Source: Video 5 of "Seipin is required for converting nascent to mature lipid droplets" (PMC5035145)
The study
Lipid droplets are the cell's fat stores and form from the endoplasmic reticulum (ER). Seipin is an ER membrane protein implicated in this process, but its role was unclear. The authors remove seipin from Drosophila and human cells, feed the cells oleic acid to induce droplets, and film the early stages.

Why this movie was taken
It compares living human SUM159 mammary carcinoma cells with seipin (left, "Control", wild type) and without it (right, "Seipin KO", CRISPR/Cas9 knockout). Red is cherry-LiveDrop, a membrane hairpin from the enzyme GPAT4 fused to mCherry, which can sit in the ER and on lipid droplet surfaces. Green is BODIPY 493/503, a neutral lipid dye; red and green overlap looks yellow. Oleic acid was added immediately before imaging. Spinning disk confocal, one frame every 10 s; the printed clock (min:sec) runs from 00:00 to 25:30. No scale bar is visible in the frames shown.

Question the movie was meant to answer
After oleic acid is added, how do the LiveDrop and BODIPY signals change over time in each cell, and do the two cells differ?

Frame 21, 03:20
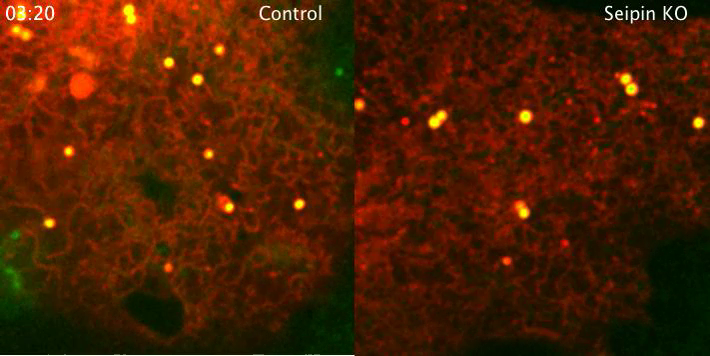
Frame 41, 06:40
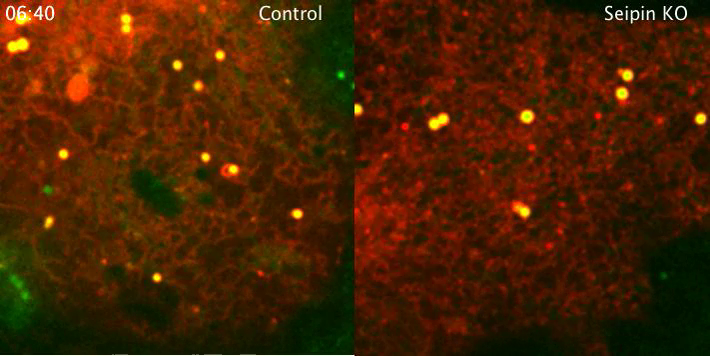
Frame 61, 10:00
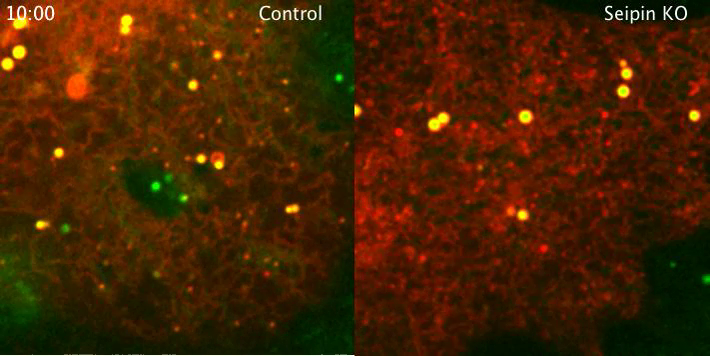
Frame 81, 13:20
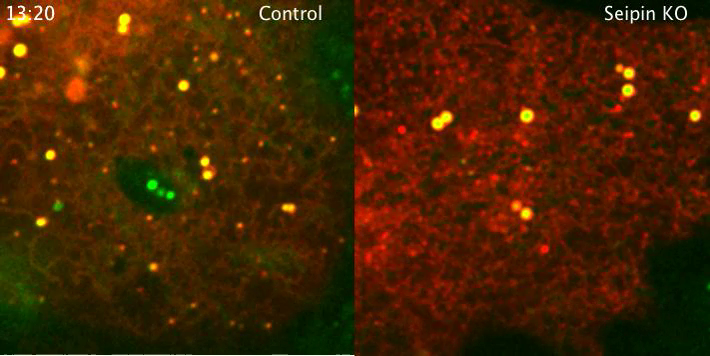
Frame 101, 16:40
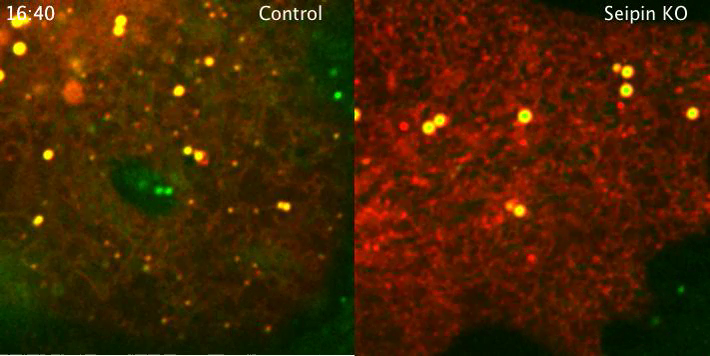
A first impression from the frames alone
One new droplet seems to mature beside an existing droplet without seipin. Seen: a tiny LiveDrop spot appears against an older droplet by about 02:40, gradually gains BODIPY, is strongly stained and separate by about 18:40, and persists to 25:30. Other small LiveDrop spots in this ER stay BODIPY-poor. Inference: an older droplet's neighbourhood, with ER contacts or local enzymes, may permit filling that isolated ER sites cannot manage without seipin. Alternatives are droplet fission, oil handed over by the neighbour, or an older droplet rising into focus. The gradual gain over many minutes makes a simple focal jump less likely.

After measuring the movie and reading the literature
One fat droplet grows without seipin
In one human cell lacking seipin, one tiny spot touching an older fat droplet really does fill with fat over about 22 minutes and then move away, but whether the older droplet helped is untested: in a seipin-depleted fly cell similar spots filled far from older droplets, and a nearby spot in the same human cell stayed empty.

What cannot be tested comes first. This is one newly seen body in one knockout cell, filmed in one plane, with no lipid tracer or enzyme marker. The cause of its filling is therefore untested.

Cells without seipin accumulate tiny ER-linked fat spots that carry LiveDrop but mostly do not fill. The first reader noticed one that did, beside an older droplet, and proposed that the neighbourhood helped.

The event is real. A LiveDrop bulge shows intermittently on the upper droplet of the pair from about frame 11 and separates as a spot by frame 20, already faintly BODIPY-positive. Its fitted BODIPY content then climbs 13.5-fold while its width grows from 1.64 to 2.73 px (late fits are to clipped pixels). A droplet rising into focus should sharpen; this one broadens as it brightens. An equally red spot nearby reads about zero in green, excluding bleed-through. The body stays about 0.5 um from its neighbour until about frame 105, then moves to about 1.25 um (scale inferred).

The explanation fares worse. The neighbour's BODIPY area grows rather than shrinks, as do distant old droplets, though saturation could hide a small hand-over. One equally red spot that came within 10.2 px of the lower droplet stayed empty, though its contact was brief. In Video 1, a seipin-depleted fly cell, 5 of 5 small BODIPY-positive bodies at frame 41 lay 30-84 px from any large droplet, so a neighbour is not required there.

Three measurements favour the first reader. In this human cell 2 of 2 strongly filling bodies were docked, while isolated positives stayed weak; but one of the two already held lipid at frame 1. Growth may have slowed after the body left, although clipping makes this uncertain and the late rate resembles an earlier docked one. And the strongest counterexample is from another species.

The paper covers the general case: most puncta fail to fill, a few larger BODIPY-positive droplets still form in many depleted cells, and some enter the expansion pathway. Figure 2B plots such positives, Figure 7 shows early GPAT4 targeting in fly cells, and Figure 3A shows this very body, unmarked. Later work describes the tiny-plus-supersized phenotype and oiling out without seipin. I found no report of docked filling, but searched only open titles and abstracts.

Verdict: a clear single example of an exceptional droplet growing without seipin. Neighbour help is not supported, at about 13% with hand-over separate at 7%.

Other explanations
1. Neighbour-assisted filling by local ER contacts or enzymes (about 13%). For: about 14 min of contact during growth; 2 of 2 strong fillers docked; possible slowing after departure. Against: 5 of 5 isolated fillers in Video 1, 1 empty spot near the same pair, continued gain after departure (area 48 to 56 px, frames 120-154).
2. Oil handed over by the neighbour (about 7%). Against: neighbour area grows, like other droplets. A small hand-over masked by synthesis is not excluded because green saturates.
3. Small pre-existing droplet hidden above or below the old one, then growing (about 11%). For: weak BODIPY when first resolved; one plane only. Changes the birth date, not the growth.
4. Full-size droplet rising into focus (about 3%). Against: width INCREASES with brightness, smooth 22 min rise, neighbour stays sharp. For: the central satellite dims at frames 51-66 and brightens again, so single-plane brightness can fluctuate.
5. Fission (under 1%). Against: begins tiny and BODIPY-poor with no loss from the parent.
6. Bleed-through, display or dye loading (under 1%). Against: an equally red spot reads about -2; background rises only 21 to 27.

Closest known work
Nearest: PMC5035145 (source, opened). Same: this cell, and a minority of droplets growing without seipin. Differs: this droplet, its contact and its departure are not discussed. What is left as new is only a description of one docked, growing, then separating body.
PMC7857593 (opened, passages): seipin counteracts ripening shrinkage of small droplets; seipin-containing droplets grow at the expense of depleted ones; without seipin droplets 'oil out' at high TAG. Consistent with uneven growth; no help from an older neighbour in the passages read.
PMC9935593 (opened, passages): review naming tiny plus supersized droplets as the typical KO phenotype; no docked filling in the passages read. It cites Salo 2019 Dev Cell on ripening, which my searches did not return and I did not open.
PMC4670494, PMC8327380: openings in search results only, not opened; different systems.

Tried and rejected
- Three-Gaussian fits before about frame 20 are degenerate; replaced by a two-droplet fit plus angular red excess.
- Automated puncta tracking in the KO fragmented (3116 tracks, 45 of 15 or more frames). Of those, 8 ended above green 20 and 3 above 60; the 3 are two fragments of the body and one of the central satellite. No enrichment statistic is claimed. The same tracker found 47 of 54 control tracks above 20, so it sees filling when it occurs (display scaling may differ between panels).
- First Video 1 distances dropped some large droplets; recomputed by mask in a check. Single plane, so some bodies may have moved in from other planes; its frame 1 has almost no BODIPY signal even on old droplets, so dye was still loading early, before the isolated fillers appeared (about frame 21 on).
- Green spots at the lower right of the KO panel lie outside the LiveDrop-positive cell and were not counted.
- Absolute BODIPY gain of the neighbours was not used, because their centres are clipped.

